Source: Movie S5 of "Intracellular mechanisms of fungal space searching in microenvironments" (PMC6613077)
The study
The authors use live-cell laser-scanning confocal imaging of the filamentous fungus Neurospora crassa, on agar and in PDMS microfluidic structures, to ask how the microtubules and the Spitzenkörper (a vesicle assembly at the hyphal tip) behave as hyphae grow freely or meet geometric constraints.

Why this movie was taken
It belongs to the basic description of microtubules in nonconstrained growth, here at a septum (a cross-wall of the hypha) rather than at the tip. The strain is Neurospora crassa GFP (rid (RIP4) mat a his-3+::Pccg-1-Bml+sgfp+, FGSC 9519), in which microtubules are genetically tagged with GFP. Left panel: GFP fluorescence (green, microtubules). Right panel: bright-field image of the same hyphal segment, including the septum. Fluorescence and bright field were captured simultaneously. Scale bar 2 µm in both panels. The file has 200 frames; the frame interval is not given and no clock is printed. Whether this hypha grew on agar or in a PDMS chamber is not stated.

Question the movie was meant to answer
How are microtubules arranged, and how do they behave over time, in the part of the hypha around a septum?

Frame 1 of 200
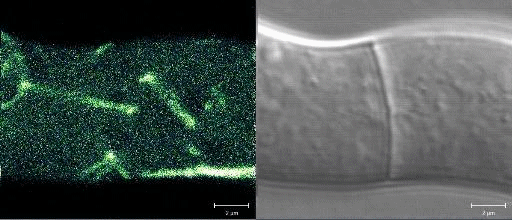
This is a mature stretch of *Neurospora* hypha, about 8 µm wide, where a cross-wall divides two compartments. In this fungus septa normally keep a central pore, so cytoplasm and organelles can pass between compartments and supply the growing tip; Woronin bodies plug the pore after injury. Microtubules are tracks for dynein and kinesin carrying nuclei, vesicles and other cargo, and they grow and shrink by exchanging tubulin dimers at their ends. Here β-tubulin (Bml) carries GFP, so polymer stands out as filaments above a haze that is probably largely unassembled dimers. The movie asks whether this array stops at, anchors to or crosses the septum, and how quickly it remodels.

At the start the septum is complete from wall to wall, and microtubules are sparse on both sides. One filament about 6 µm long runs obliquely to the septum and ends in a brighter spot near its middle, where a pore would be expected, though no pore is resolved. Across the septum lie a short oblique filament and a much brighter strand along the cell cortex, probably a bundle. Filaments also meet at bright junctions, which could be crossings, bundling points or nucleation sites. Because this is an optical section, an apparent end may simply leave focus; one frame cannot show growth or direction.

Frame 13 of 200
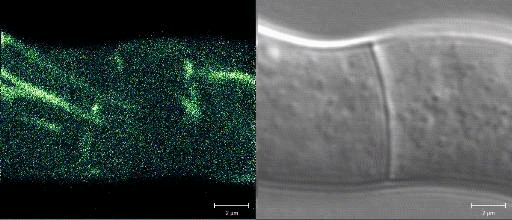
The microtubules around the septum are rearranged so fast that no filament from the start can be followed to now, and much of this is movement rather than assembly. The septum and side walls stay fixed and sharp, so stage or focus drift does not explain it. The cortical bundle slides along the side wall away from the septum, its near end travelling about 6 µm within four frames until it leaves the view. Elsewhere filaments appear at new angles, some curved. Flow or motors probably carry them; dynamic instability may add to the turnover, and the bright-field granules rearrange too. Without a frame interval, rates cannot be given.

Midway through, a bright strand spans the septum at its midpoint, reaching into both compartments, while another filament runs toward the side wall close to the septum. One frame later most of the strand lies beyond the wall, its leading end over 4 µm out, so it was probably carried through a central pore, though overlap in depth remains possible. Now the longest filament stops about 2 µm short of the septum, arguing against permanent anchoring.

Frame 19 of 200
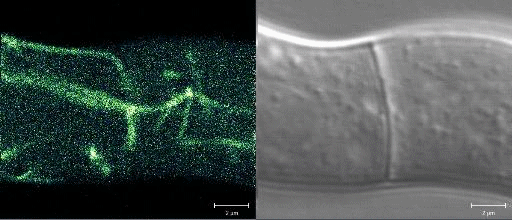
The microtubules now converge on the middle of the septum and pass through it as a bundle, strengthening the case for a central pore. Several filaments fan out across one compartment, and one reaches the septum almost at once. A thin strand then continues into the neighbouring compartment, while the filaments behind it gather into a bright node that shifts about 1 µm and settles at the septum's midpoint. The wall is solid elsewhere, so the pore probably acts as a funnel, with crosslinking or motors zipping filaments together.

Filaments that miss the opening seem to be deflected: one runs along the side wall, bends sharply at the septum and follows its face to the node, while another arm follows the lower half. Across the septum, the strand now meets other filaments about 3 µm away. In *Aspergillus*, septa carry microtubule-organizing centres, so nucleation here is possible, but the node forming before the septum fits gathering better. Growth and sliding cannot be separated.

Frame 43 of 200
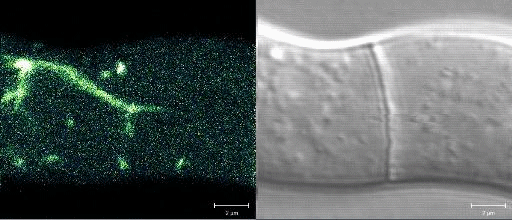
The microtubule array at the septum is lost and then rebuilt through the same point, with polymer carried both away from and back to the wall. A straight bundle first crosses the septum's midpoint and reaches nearly 5 µm into the next compartment, where its end bends sharply. Filaments then meet at the midpoint again, one following the septum face to a bright node beside the side wall. As the through-link parts, that node retreats about 5 µm from the septum in three frames, as if tension had been released, though reversed flow or motors could do the same. The septal region almost empties, leaving a thin filament on the septum face for several frames and others farther back. Transport thus explains part of the clearing; depolymerization may add to it.

A short bright segment then moves about 2.5 µm up to the midpoint from the compartment behind and stays there for several frames, so it was delivered rather than nucleated at the septum. Now a thick bundle reaches the midpoint from a bright cortical junction, and only a thin strand continues about 1.5 µm beyond. The repeated crossing site further supports a central pore with transient links.

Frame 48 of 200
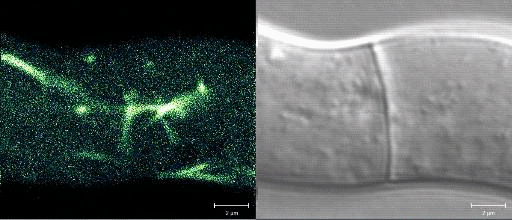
The microtubule bundle now appears to be carried through the septum rather than merely growing past it. Its bright branch point, which began at the cortex, advances about 4 µm toward the septum over three frames. As it nears, the strand beyond the septum lengthens to about 5 µm. The brightness then switches sides: the bundle behind splays into thinner filaments, while a thick, hooked bundle appears just beyond the septum. Granules also form streaks converging on the midpoint, so cytoplasmic flow through the pore probably drags the filaments, although motors could help. Where my earlier notes could not separate growth from sliding, the moving branch point now favours transport, though some growth may add to it.

An arm along the septum face instead persists and lengthens from about 1 to 2.5 µm, probably because it is sheltered from the flow or held at the pore rim. Now the transported bundle splays in the next compartment, joined to the septum by a strand, while another bundle arrives behind.

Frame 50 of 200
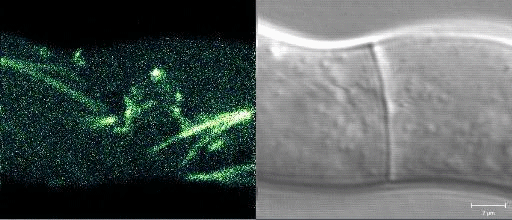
The microtubules on both sides of the septum keep moving the same way, while those at the pore stay put, which strengthens the case for cytoplasmic flow. Behind the septum, a bright tubulin spot advances about 1.5 µm toward it. Beyond it, a branched filament pair by the side wall moves about as far away, and the thick bundle's leading end travels nearly 3 µm. Faster movement away from the wall would fit flow, although motors could still contribute.

The bundle that came through has lost its visible link to the septum. It first appears strongly curved, then straight and oblique, as if flow had swung it around; its greater visible length may mean more of it entered focus. The strand it left behind shortens and dims, through either depolymerization or loss of focus.

The branched cluster at the septum's midpoint hardly moves and becomes thinner, suggesting that some filaments are held at the pore rim. Behind it, the next bundle now almost reaches the pore.

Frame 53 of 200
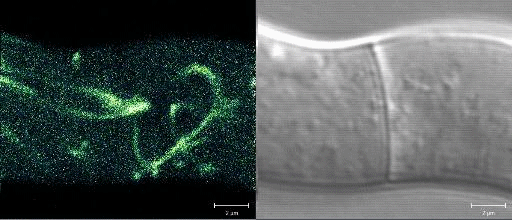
Cytoplasm beyond the septum probably swirls as well as streaming forward, because microtubules there now bend and move back toward the wall. The oblique bundle curves, and its near end sweeps back to the septum beside the side wall. Its bright junction then also appears nearer the septum, leaving a looped array along the septum face and side wall. A jet through a narrow pore could set up such a return flow, and vortices beside septa are known in *Neurospora*, although on the upstream side. Dynein or kinesin could also buckle the filaments, as could organelles filling the tubulin-poor areas they curve around. My last note's one-way motion was therefore too simple.

Behind the septum, the incoming bundle's bright end first lingers about 1.5 µm short of the midpoint. Two converging arms then merge and pass through it, ending bluntly about 1 µm beyond, as funnelling through a pore predicts. The filament held at the midpoint first arches toward the opposite side wall, but its link is no longer visible.

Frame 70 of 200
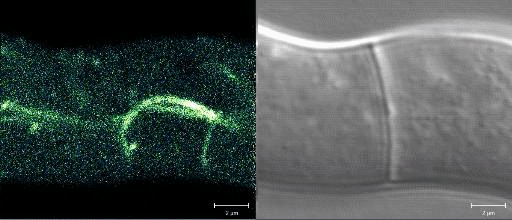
The microtubule array goes through another cycle of passage, clearing and rebuilding, so the septum carries traffic in bursts rather than a standing bridge. The incoming bundle first crosses the midpoint, reaching about 3 µm beyond, and filaments splay from a point just past the wall. That focus is gone three frames later, so it was probably a bundle opening after the pore rather than a stable organizing centre. A thinner strand still crosses, then the region nearly empties; the septum stays sharp, and depolymerization and export remain hard to separate.

A node then returns at the midpoint, with one arm behind the septum and a curved filament beyond. Local nucleation could produce this, but so could a newly arriving bundle. Now a thick bundle arches about 5 µm beyond, while its near end hooks back along the rear face, as if draped over the pore rim while being pulled through. The earlier loop has disappeared, so the proposed return flow gains no support here.

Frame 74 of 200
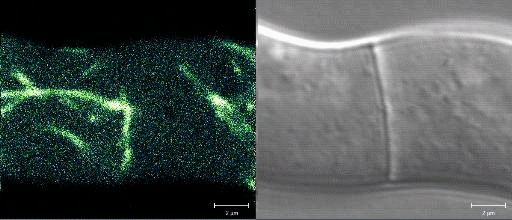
The microtubule link through the septum breaks beyond the pore, while filaments on its rear face persist. The arch first dims and thins in its middle, then separates into a bright branched bundle and a stub projecting about 2.4 µm from the septum. The stub shortens to roughly 1.4 µm and disappears, while the separated bundle stays at about the same distance and tilts. Sustained outflow therefore explains this phase poorly. Depolymerization from a newly exposed end is plausible, after severing or tension-driven breakage, but retraction through the pore or loss of focus could look similar.

The hooked end straightens and lengthens along the rear face from about 2.5 to nearly 4 µm, almost reaching the side wall. My last note's idea that it was being pulled through now looks wrong: growth or lateral sliding fits better. Meanwhile, the incoming bundle brightens at the midpoint and now bends sharply into this arm, with no visible filament crossing. The pore rim probably holds or deflects microtubules that fail to enter.

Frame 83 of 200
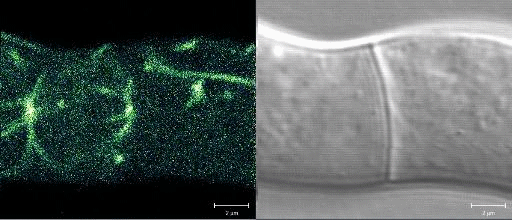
The microtubule array behind the septum detaches from the incoming supply while its rear-face arm survives for a time, so the arm does not need that bundle to persist. The link first thins, then the bundle ends about 2 µm short. The arm keeps its place beside the midpoint, but its far end peels away from the wall and curls back from the side wall, as if held at the pore rim and free elsewhere. It later shortens to roughly half its length, by depolymerization or by leaving focus.

Beyond the septum, a short hooked filament first appears close to the midpoint without a visible link. Later a thin strand from the arm's node briefly slants past the septum line toward a long filament by the side wall, so the arm may be drawn through for a moment; that contact is then lost. Near the side wall, tubulin haze is missing where bright field shows a round body about 2 µm wide, probably a vacuole or nucleus. This supports the earlier suggestion that organelles exclude microtubules, which skirt it.

Now filaments radiate from a new node nearly 6 µm behind the septum, probably another incoming bundle or junction. A long filament lies beyond, but none visibly crosses.

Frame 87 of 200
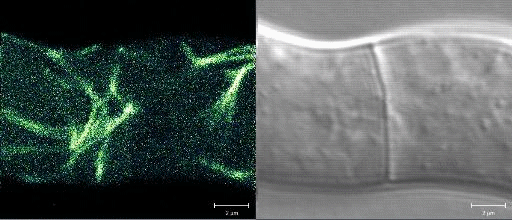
The microtubule node behind the septum was indeed another incoming bundle, and it now docks at the pore region without clearly passing. As the node shifts about 2.5 µm closer, a bright arm runs ahead and meets the septum's midpoint, where the old rear-face arm merges into it or is lost. Beyond the septum, an angled filament segment moves about 2 µm away over roughly the same frames as the node covers a similar distance, so shared cytoplasmic flow probably carries both, though motors could contribute.

The advance then nearly stops. The node holds about 4 µm from the midpoint and opens into a mesh of splayed filaments, some reaching back toward the cortex. A faint strand briefly extends about 1.5 µm beyond the midpoint, but the bundle now ends bluntly there. Crosslinked side branches may be too wide for the pore, or cortical filaments may tether it. In bright field the septum line is slightly interrupted at this point, consistent with a pore, although a nearby organelle could look similar.

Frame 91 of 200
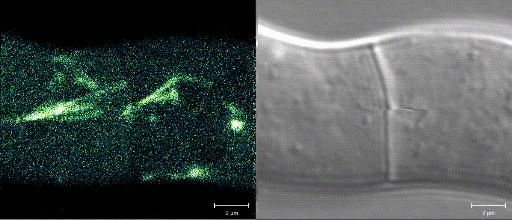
The microtubule bundle docked at the pore now passes through and separates from its branched rear, so the stall in my last note was brief. A thin strand first extends about 2 µm beyond the septum; the strand then thickens, and a forked bundle reaches about 5 µm beyond, with its rear end still near the midpoint. The remaining filaments behind narrow into a spindle-shaped bundle whose far end retreats 3–4 µm from the septum over the last two frames. One shared flow cannot easily explain these opposite movements. Opposing motor forces, or recoil once the link broke or slipped, seem more likely, though tilting out of the section could contribute.

In bright field, a fine, elongated structure now spans the septum exactly at its midpoint. It does not follow the oblique bundle, so it may be an organelle squeezing through, making this the strongest evidence yet for an open pore. Farther beyond, the long filaments shrink to bright spots, by depolymerization or by turning end-on.

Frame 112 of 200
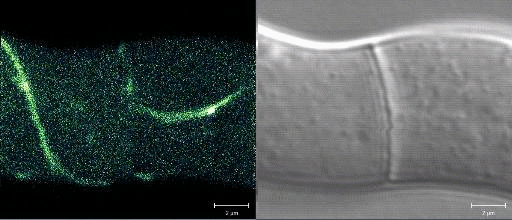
The microtubule network near the septum collapses and is then re-supplied through the midpoint in discrete pieces rather than by a standing bundle. The earlier bundles leave or disassemble, leaving short fragments and spots on both sides. A bright cluster then forms behind the septum, advances to the midpoint, passes it and within two frames lies mostly 2–5 µm beyond as a thick, splayed bundle. Later a segment a little over 2 µm long approaches obliquely from behind and next projects from the midpoint at nearly the same length. Growth would not conserve its length, so transport through a central pore explains this best, although identity between frames is inferred.

Spots repeatedly flank the corner where the septum meets the side wall, before a bundle extends from there into the next compartment. They may mark nucleation, or microtubules encircling the septum's edge seen end-on. Now an arched filament about 6 µm long begins at the midpoint, while faint polymer follows the septum toward the opposite side wall.

Behind the septum, a filament crosses the whole hypha and bends along the side wall, so the array is not always directed at the pore. The elongated structure no longer spans the septum, whose line is now slightly kinked, perhaps by local flexing or a neighbouring organelle.

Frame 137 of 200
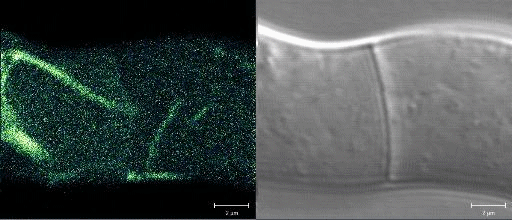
The microtubule array is again threaded through the midpoint, first by a thin filament that probably grows and then by a continuous bundle. Behind the septum a filament runs along the side wall into the septum's corner and stays there for several frames, while a branched mesh sends an arm to the septum face. From the midpoint a thin straight strand lengthens from about 2.5 to 6 µm in three frames. Its base stays at the pore and no bundle follows, which fits growth better than most events so far, though sliding is possible.

The mesh then breaks up and pieces scatter beyond, while an arm along the septum face persists for about eight frames. Next a continuous link runs from the rear cortex through the midpoint to over 6 µm beyond. When it parts, a thick branched piece moves 2–5 µm past the wall and farther out, while the rear piece draws back about 2 µm. Such opposite movements suggest recoil after tension, or opposing motors.

A cortical bundle instead reaches the corner and curls along the septum face, as expected where the wall is solid. Now a bundle runs along the side wall from that corner into the next compartment; local assembly remains possible there. Behind the septum, a fresh bundle from a cortical junction ends at the midpoint, apparently restarting the docking cycle.

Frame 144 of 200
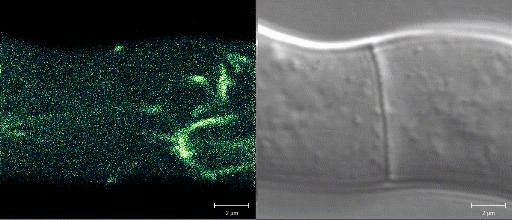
The docked microtubule bundle passes through the septum, soon followed by another, so polymer shifts from the compartment behind to the one beyond. The first bundle's cortical end swings free while a thin strand extends through the midpoint. A bright node then appears there with an arm bent along the septum face, as if briefly caught at the pore rim. Next, a straight bundle narrows into a faint strand crossing to a bright, curved bundle over 3 µm beyond. Its remaining segment dims and disappears as a branched bundle appears beyond, probably through transport by flow or motors; depolymerization could also clear the rear.

The side-wall bundle shrinks to a spot at the septum's corner, then fades, weakening the case for sustained assembly there. A spot at the opposite corner persists over the last three frames, suggesting that some microtubules are held or nucleated at the septum's edge.

Now the rear is nearly empty. Beyond, a hairpin-shaped bundle trails its arms away from the septum, consistent with outflow or bending around an organelle.

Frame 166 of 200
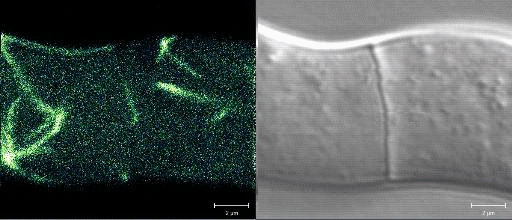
The exported microtubules first drift back toward the septum, and then polymer passes forward through it again, so the one-way traffic can briefly reverse. The hairpin network moves out, then returns about 3 µm over four frames, while a strand behind the septum also withdraws. Movement in the same direction on both sides fits a transient reversal of cytoplasmic flow, although motors could contribute. As the return starts, a fine streak crosses the septum's midpoint in bright field, again suggesting an open pore. The returned network is then joined to the midpoint by a strand and forms a looped mesh 1–4 µm beyond.

Forward passage resumes when another bundle arrives and crosses, and soon a continuous strand joins a large network farther out. Just beyond the pore it arches over a tubulin-poor area about 2 µm wide, probably an organelle. The link is lost, two bundles converge on the midpoint, and a straight segment crosses and moves off beyond. A new branched network now stands more than 3 µm behind.

A short filament follows the septum from its midpoint toward a side wall, probably deflected or held there. Spots at the septum's corners come and go, so they look more like brief contacts than the stable nucleation sites I suggested.

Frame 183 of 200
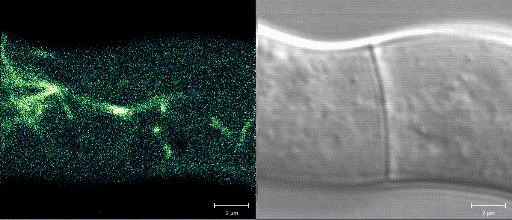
The septum region goes through another full cycle of breakup and re-supply, ending with microtubules again passing through its midpoint as a continuous bundle. The network behind the septum first shifts toward it: its bright cortical junction moves about 3 µm along the side wall, probably carried by flow or motors, and one arm reaches the midpoint. The network then breaks up; a strand and smaller pieces cross or lie just beyond, leaving fragments on both sides and spots along the septum face. Next the septal zone empties while small pieces lie nearly 5 µm beyond, probably exported, although depolymerization could add to the loss.

A new network then forms behind the septum. A faint strand shows briefly just beyond the midpoint, but it is gone again before the thick bundle crosses within a single frame, so this cycle gives little support to a leading filament. Now a branched node about 4 µm behind is joined to a bright segment at the pore and a strand reaching about 3 µm beyond. One spot on the septum face stays in place for several frames and then vanishes, which again favours temporary contacts over stable nucleation sites.

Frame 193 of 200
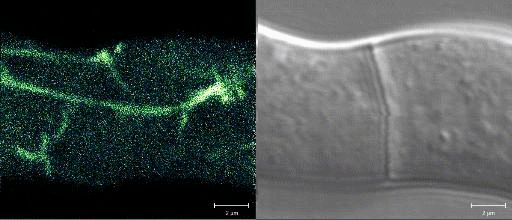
The microtubule array passes one bundle through the septum and then threads another, restoring a through-link at least 13 µm long that spans nearly the whole view. The bright segment at the pore first moves 2–3 µm beyond the wall. The bundle behind then withdraws or breaks about 3 µm short, and the exported network separates and drifts off, leaving a node at the midpoint with an arm along the septum face.

At that moment granules in bright field smear into fine streaks converging on the midpoint from both sides, as in an earlier cycle. Fast cytoplasmic flow through a pore would explain this best.

A thin strand again crosses while a thick bundle waits behind. A bright, splayed cluster then appears just past the wall and advances 1.5–2 µm per frame to about 5 µm beyond, trailing the link behind it. This movement favours a bundle being drawn through, with some tip growth possible.

A cortical bundle meanwhile reaches the septum's corner and sends an arm along the rear face toward the midpoint, supporting guidance by the solid wall. The septum is slightly kinked and interrupted at the crossing site, possibly by flexing around the pore.

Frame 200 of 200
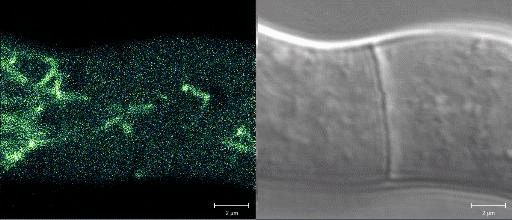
The microtubule link breaks beside the septum, and a new set of filaments then funnels into the same midpoint. The long bundle first thins and parts near the pore. Its leading part moves off into the next compartment while the rear part stops about 2 µm short, then briefly reaches the septum again. Flow or motor pull could have snapped or slipped it, though loss of focus is possible.

Several strands from a new network next converge on the midpoint, just as a fine structure crosses the septum there in bright field, again fitting material squeezing through an open pore. A filament curved along the rear face does not last. Now a short branched piece spans the midpoint, detached from the mesh behind, and a bent fragment lies 3–5 µm beyond.

Across the movie, microtubules repeatedly gather, cross and clear without a lasting bridge or stable septal organizing centre. Transport through a central pore explains this best, but growth and shrinkage remain unresolved.

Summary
*Neurospora* hyphae normally share cytoplasm through a central septal pore, and streaming there can be very fast (PMC2694278). Microtubules here behave like cargo caught in that traffic as well as tracks for it. No frame interval is given, so times are frame numbers. The array was sparse at frame 1 and turned over within a few frames. By frame 19 filaments were gathering into a node at the septum's midpoint and crossing as a bundle. By frames 48–50 bundles had passed into the next compartment and moved on, leaving thin filaments at the midpoint. Docking, passage, breakage and clearing then repeated: links were lost around frames 74–83, a bundle passed by 91, discrete pieces passed at 101–109, a full link formed and parted at 127–129, the rear was nearly empty at 144, and links returned by 158, 183 and 193 before parting again by 200. Where successive frames can be matched, the array moves forward about three times as often as backward, probably by cytoplasmic flow with possible help from motors. Backward movement is real, though (frames 27–30, 53, 91, 129–131 and 147–151). Growth and depolymerization probably contribute too.

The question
The movie answers this partly. The arrangement is fairly clear: microtubules form changing branched bundles that often converge on the septum's midpoint, while others follow the side wall or the septum face. Just beyond the wall, about half of the polymer lies in the central 1.6 µm, against about a quarter 2–3 µm behind, with no lasting bridge or permanent anchor. This supports passage through a central pore, though fluorescence does not resolve the opening, and the fine bright-field streaks across the midpoint (frames 67, 91, 147 and 199) are only suggestive. The mechanism is partly settled: segments at frames 36–38 and 107–109 arrived from behind, which favours transport over septal nucleation, whereas a thin strand lengthening from the pore at 116–119 looks like growth. Single filaments cannot be followed for long, one optical section confuses disassembly with loss of focus, and rates cannot be calculated.

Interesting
First, a thin strand often crosses before a thick bundle (frames 17–21, 43–47, 88–89 and 138–140), though not clearly at 183. Leading filaments may guide or pull crosslinked followers through the pore. I am moderately sure of the order, much less of the cause. Photobleached marks on bundles would separate sliding from growth; dynein and kinesin mutants would test pulling.

Second, arms on the rear face of the septum outlast the passing bundles (frames 48, 74, 83 and 121–128), and polymer there is nearly three times as abundant as on the far face. The pore rim may hold filaments, or the wall may shelter them from flow. In *Neurospora* the plus-end protein MTB-3 accumulates at mature septal pores (PMC3741187), while tagged γ-tubulin is listed only at spindle pole bodies (PMC10823093); this fits holding better than nucleation. Retention is fairly clear, attachment is not. Fast volume imaging with MTB-3, a pore-rim protein and γ-tubulin would test it.

Third, traffic is pulsed and can recoil. Granule streaks converge on the midpoint during two bursts (frames 45–48 and 188), and rear pieces spring back as through-links part (frames 27–30, 90–92 and 128–131), as if bundles in the pore were under tension. Both sides move backward together at 147, which looks more like reversed flow. I am only moderately confident, because scanning could smear fast granules. Timed tracking of inert particles, while changing the osmotic pressure difference, and laser cutting of a through-bundle would separate flow from tension.

